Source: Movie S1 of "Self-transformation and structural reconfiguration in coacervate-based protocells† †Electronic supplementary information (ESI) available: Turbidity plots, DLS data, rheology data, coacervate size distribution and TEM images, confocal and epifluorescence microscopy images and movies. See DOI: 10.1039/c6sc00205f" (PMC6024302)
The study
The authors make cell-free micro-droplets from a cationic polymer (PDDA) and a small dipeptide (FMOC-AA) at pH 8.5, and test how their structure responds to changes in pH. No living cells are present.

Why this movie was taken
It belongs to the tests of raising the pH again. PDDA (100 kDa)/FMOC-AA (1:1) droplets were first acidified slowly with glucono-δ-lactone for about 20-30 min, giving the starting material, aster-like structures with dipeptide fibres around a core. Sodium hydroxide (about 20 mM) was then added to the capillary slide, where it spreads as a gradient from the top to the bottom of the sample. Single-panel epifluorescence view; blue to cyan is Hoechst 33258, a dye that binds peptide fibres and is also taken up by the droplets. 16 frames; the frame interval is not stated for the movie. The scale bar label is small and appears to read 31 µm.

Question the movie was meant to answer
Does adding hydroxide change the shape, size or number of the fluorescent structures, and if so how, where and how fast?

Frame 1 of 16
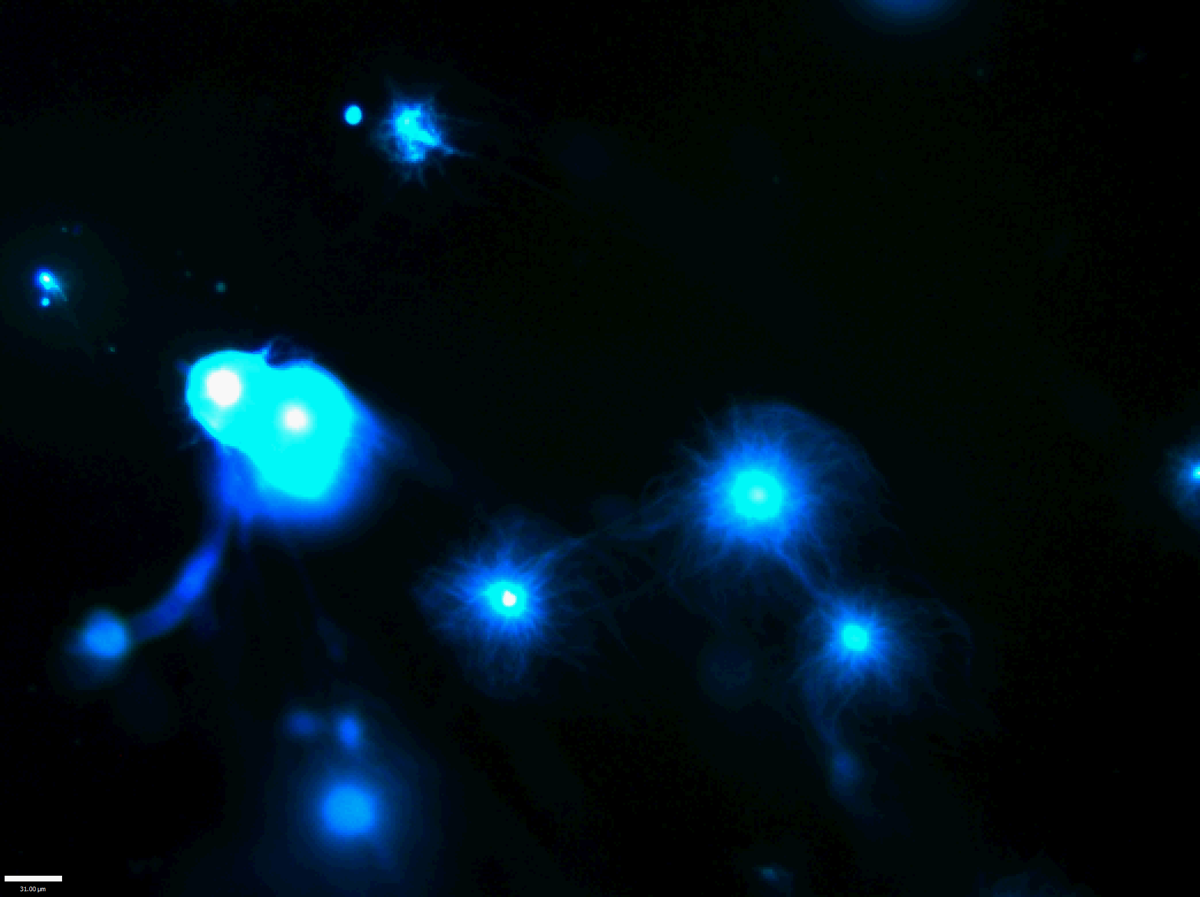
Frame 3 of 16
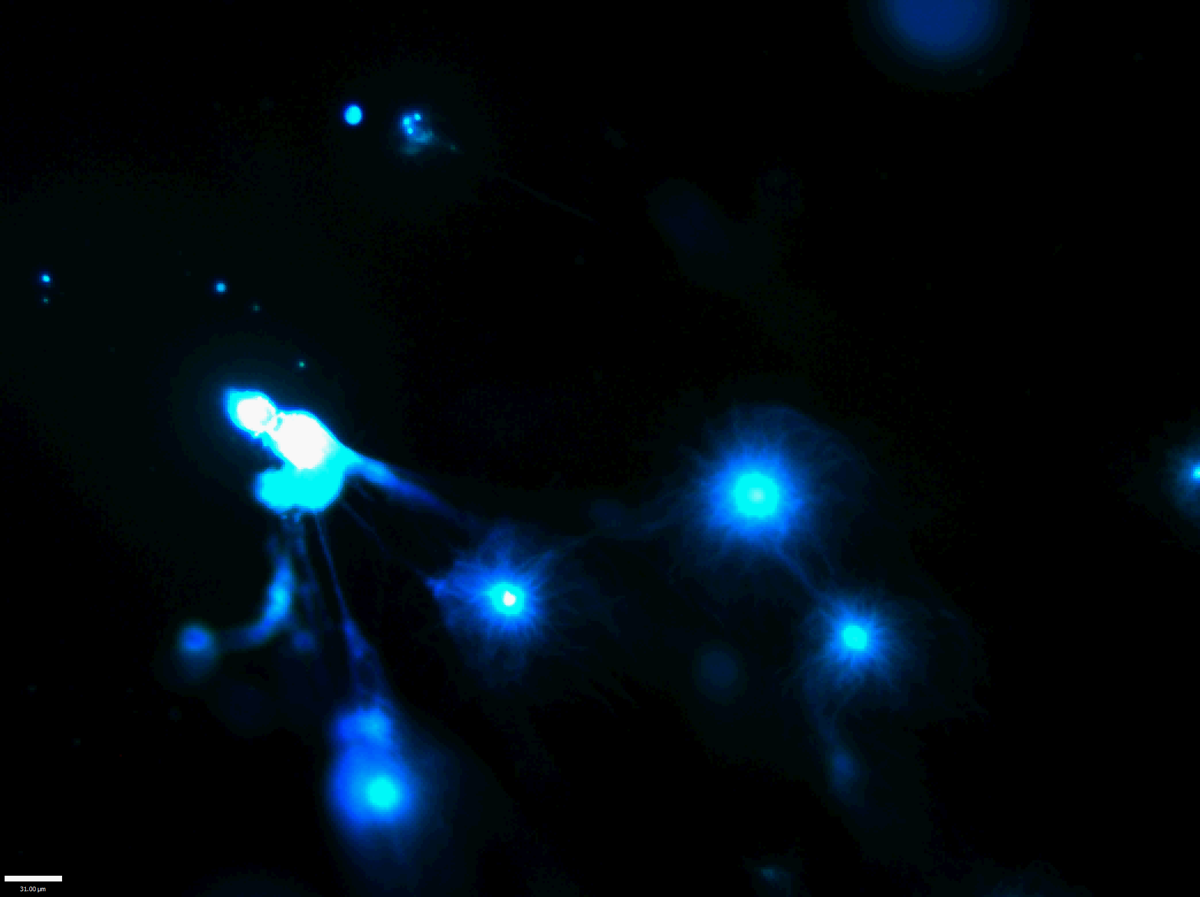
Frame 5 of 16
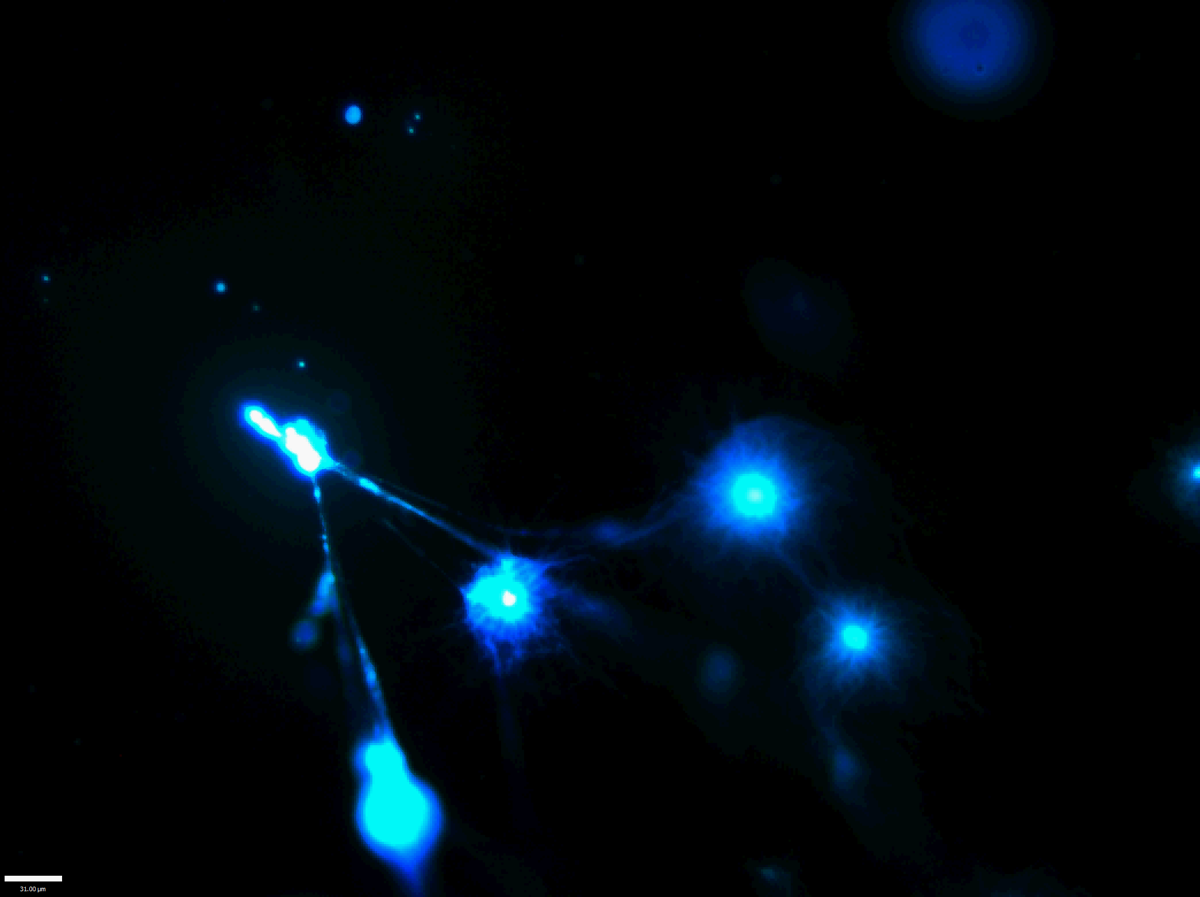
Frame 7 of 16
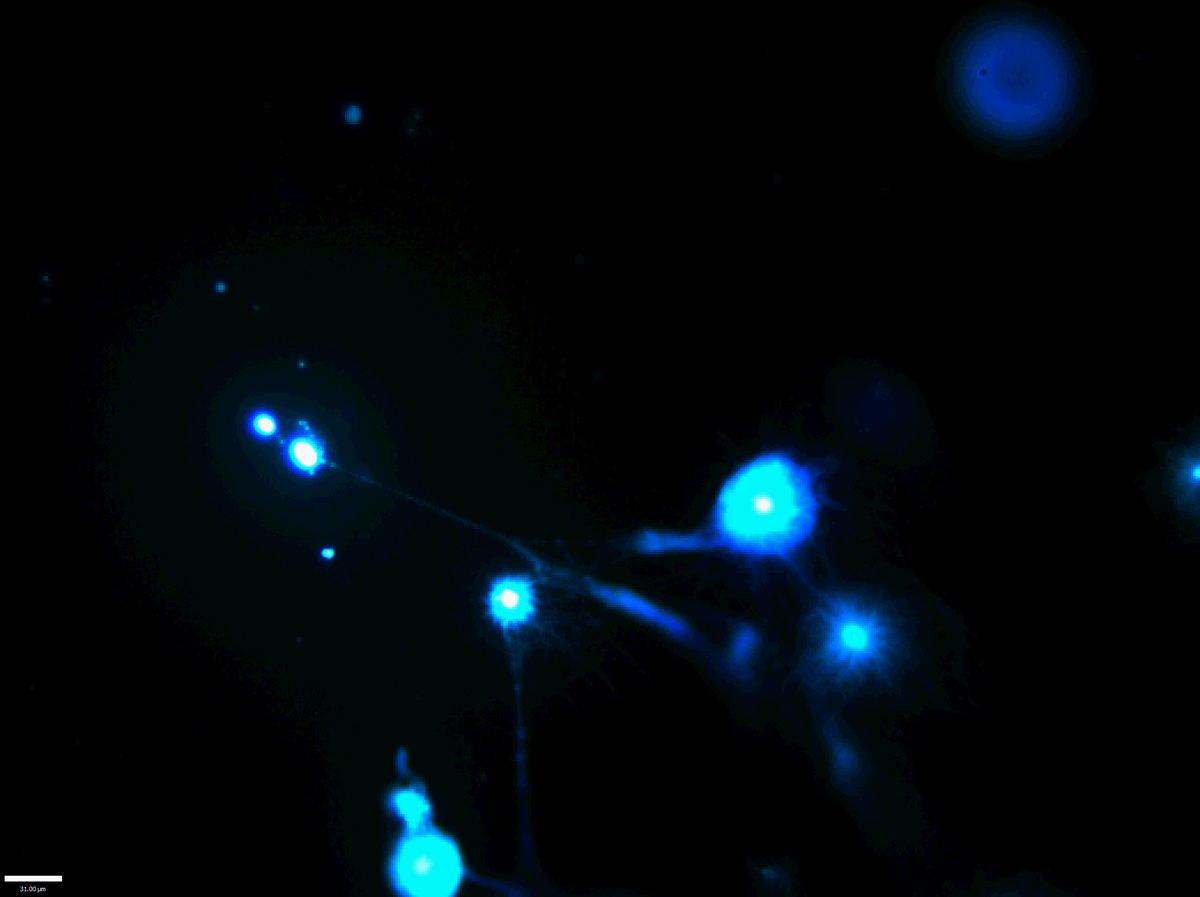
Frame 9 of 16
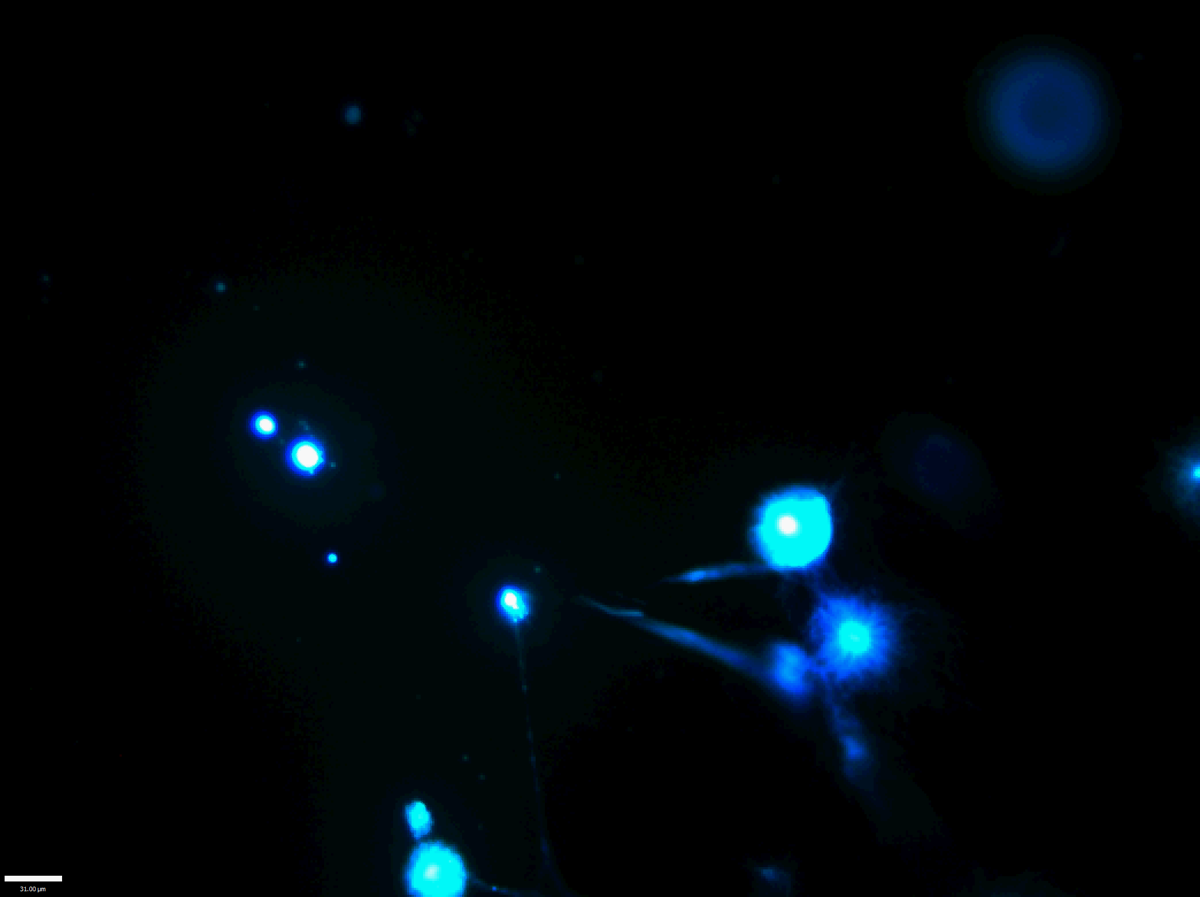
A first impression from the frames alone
The type of core at the start, not aster size, seems to predict what survives hydroxide. Seen: bodies with small, near-saturated cores in frame 1 (two in the large mass, one in the middle aster) leave the brightest compact remnants. The larger right-hand aster has the widest halo of the framed asters but a broader, less intense core; it ends as a few dim specks. The lowest body, also without a sharp core, collapses to tiny beads. The lower-right aster, with a broad core, leaves a small two-lobed body. Inference: fibre growth may use up the droplet reservoir, so extensively converted asters have no dense PDDA/peptide droplet left, while incompletely converted ones keep one that outlasts the fibres. Base may therefore mostly uncover surviving droplets rather than re-form them. Caveats: few objects, saturated display, different focal planes, and right-hand asters reached later. The larger aster also shows a pale central spot around frames 7-10, so its core is not simply absent.

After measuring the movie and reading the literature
Core sharpness does not predict base remnants
When base dissolves these fibre-covered droplets, a sharp starting core does not reliably predict what remains, although larger cores tended to leave larger droplets in six of the seven asters of the companion movie.

These droplets of polymer and dipeptide grow fibres when acidified and lose them when base arrives. The first reader proposed that the look of the core beforehand, sharp or broad, predicts what survives because extensive fibre growth uses up the droplet. That mechanism cannot be tested here: neither movie labels the polymer, and the main movie has no brightfield.

The outcomes are mostly in the pixels. All three sharp-cored bodies leave compact remnants, while the larger right-hand aster ends as two dim specks. The rule drawn from them is weak. The larger right core looks broader than the middle one in green, but both are 7 pixels in red, the least saturated channel. Its red peak also rises during collapse and then vanishes. With six bodies, core signal ranks with remnant size at rho 0.71 and total signal at 0.66; one frame earlier both are high (up to 0.94), and at the last frame both are low (0.54 and 0.37). Core and size are therefore not separated, contrary to the claim.

The companion movie, with seven asters and a closing brightfield frame, is a better test. Core sharpness is not detectably related to brightfield droplet radius (rho 0.42, p=0.35). Two of seven are clear exceptions: a diffuse core (B765) becomes one crisp droplet, and a sharp core (C573) ends in fragments. Core area does better, and this goes against dismissing cores altogether: rho 0.93 in six asters, falling to 0.66 (p=0.11) with the seventh, which still had its halo. Larger cores may well leave larger droplets, but total material is an equally good account.

Fluorescence is also an uncertain measure of survival. Eight of eight non-aster droplets visible in brightfield end nearly dark, and three of them began bright. One was tracked and dimmed more than tenfold at nearly constant width. Against this, among the seven asters alone, final glow does follow brightfield size, and the main-movie remnants narrow as they fade. Bleaching, dye loss and real shrinkage cannot be told apart.

The paper reports retraction into one droplet or division into several, blames flow for division, and places labelled polymer in the core. Its Fig. 5a is the middle aster of this movie, and Fig. 5c shows a sharp core leaving a droplet plus specks. I found no claim there that core type predicts fate.

So core sharpness fails in the one other movie available; a plain core-size effect stays open, on six of seven asters.

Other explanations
1. Reservoir depletion (first reader): about 20% as the main cause; UNTESTED, since it needs labelled polymer.
For: the larger right aster has the widest halo outside the large mass and ends as specks. The authors attribute limited fibre extension to gel formation in the core depleting released FMOC-AA; one AFM image shows a ring without a core (Fig. 4e). Core area result in six S2 asters.
Against: B765; the large mass combines the highest total signal with the largest remnants; a bright compact core appears in the larger right aster during collapse.

2. Total material: bigger start, bigger remnant. About 40% as a contributor; not separable from core size.
For: main rho=0.66-0.94 except 0.37 at f16; S2 bright area 0.77, n=6.
Against: the larger right aster; S2 0.25, n=7.

3. Order of arrival or flow. About 25% as a contributor.
For: collapse order rho=-0.93, n=6, post hoc; strands drawn out at f13-f15; the authors blame turbulent flow for fission.
Against: falls to -0.32 at f16; confounded with position and core in one field.

4. Focus and saturation make cores look broad or absent. Shown to contribute (red and green widths differ; the lowest body sharpens f1-f6), but cannot alone explain the larger right aster ending as specks.

5. Base uncovers surviving droplets and does not re-form them. Not testable here. The middle remnant stays at the core position, which fits both; several beads in D480 suggest some new droplet formation or break-up.

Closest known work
PMC6024302 (source; opened, passages): nearest. Same: this movie, one-droplet and several-droplet outcomes, labelled polymer in the core. What is left: a per-aster comparison of core and remnant, and of glow with brightfield, both on few objects and without a positive result that holds for all asters.
PMC10533390 (opened, passages): protein condensates whose interface promotes fibrils, which may recruit monomers from the dilute phase or from dissolving smaller droplets. Differs: amyloid, no pH reversal, no remnant.
PMC9400878 (opened, passages): individual coacervate droplets tracked; shrinkage rate constant independent of volume. Differs: fuel-driven, no fibres.
PMC8179374 and PMC7187140 (abstracts in search only): pH-driven coacervate assembly and dissolution, no asters.
Five searches of open-access titles and abstracts.

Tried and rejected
First core measurement used misplaced centres because the preview panels carry a title strip; redone in a check. Green width as core width: rejected, clipped. Core red maximum in S2: no link (rho=-0.36). First ring fit failed for G1010, C573 and D480; the refit searches from 4 px, so 4 px for C and D is a floor, and C uses its nearby bead. G1010 fits 7 px but its line profile is about 17 px across. Fluorescent FWHM of dim447 unstable, not used. Collapse frames and halo-free frames were chosen by eye; results shift with that choice, as reported. Many correlations were tried on 4-7 objects with no correction, so small p values are weak.

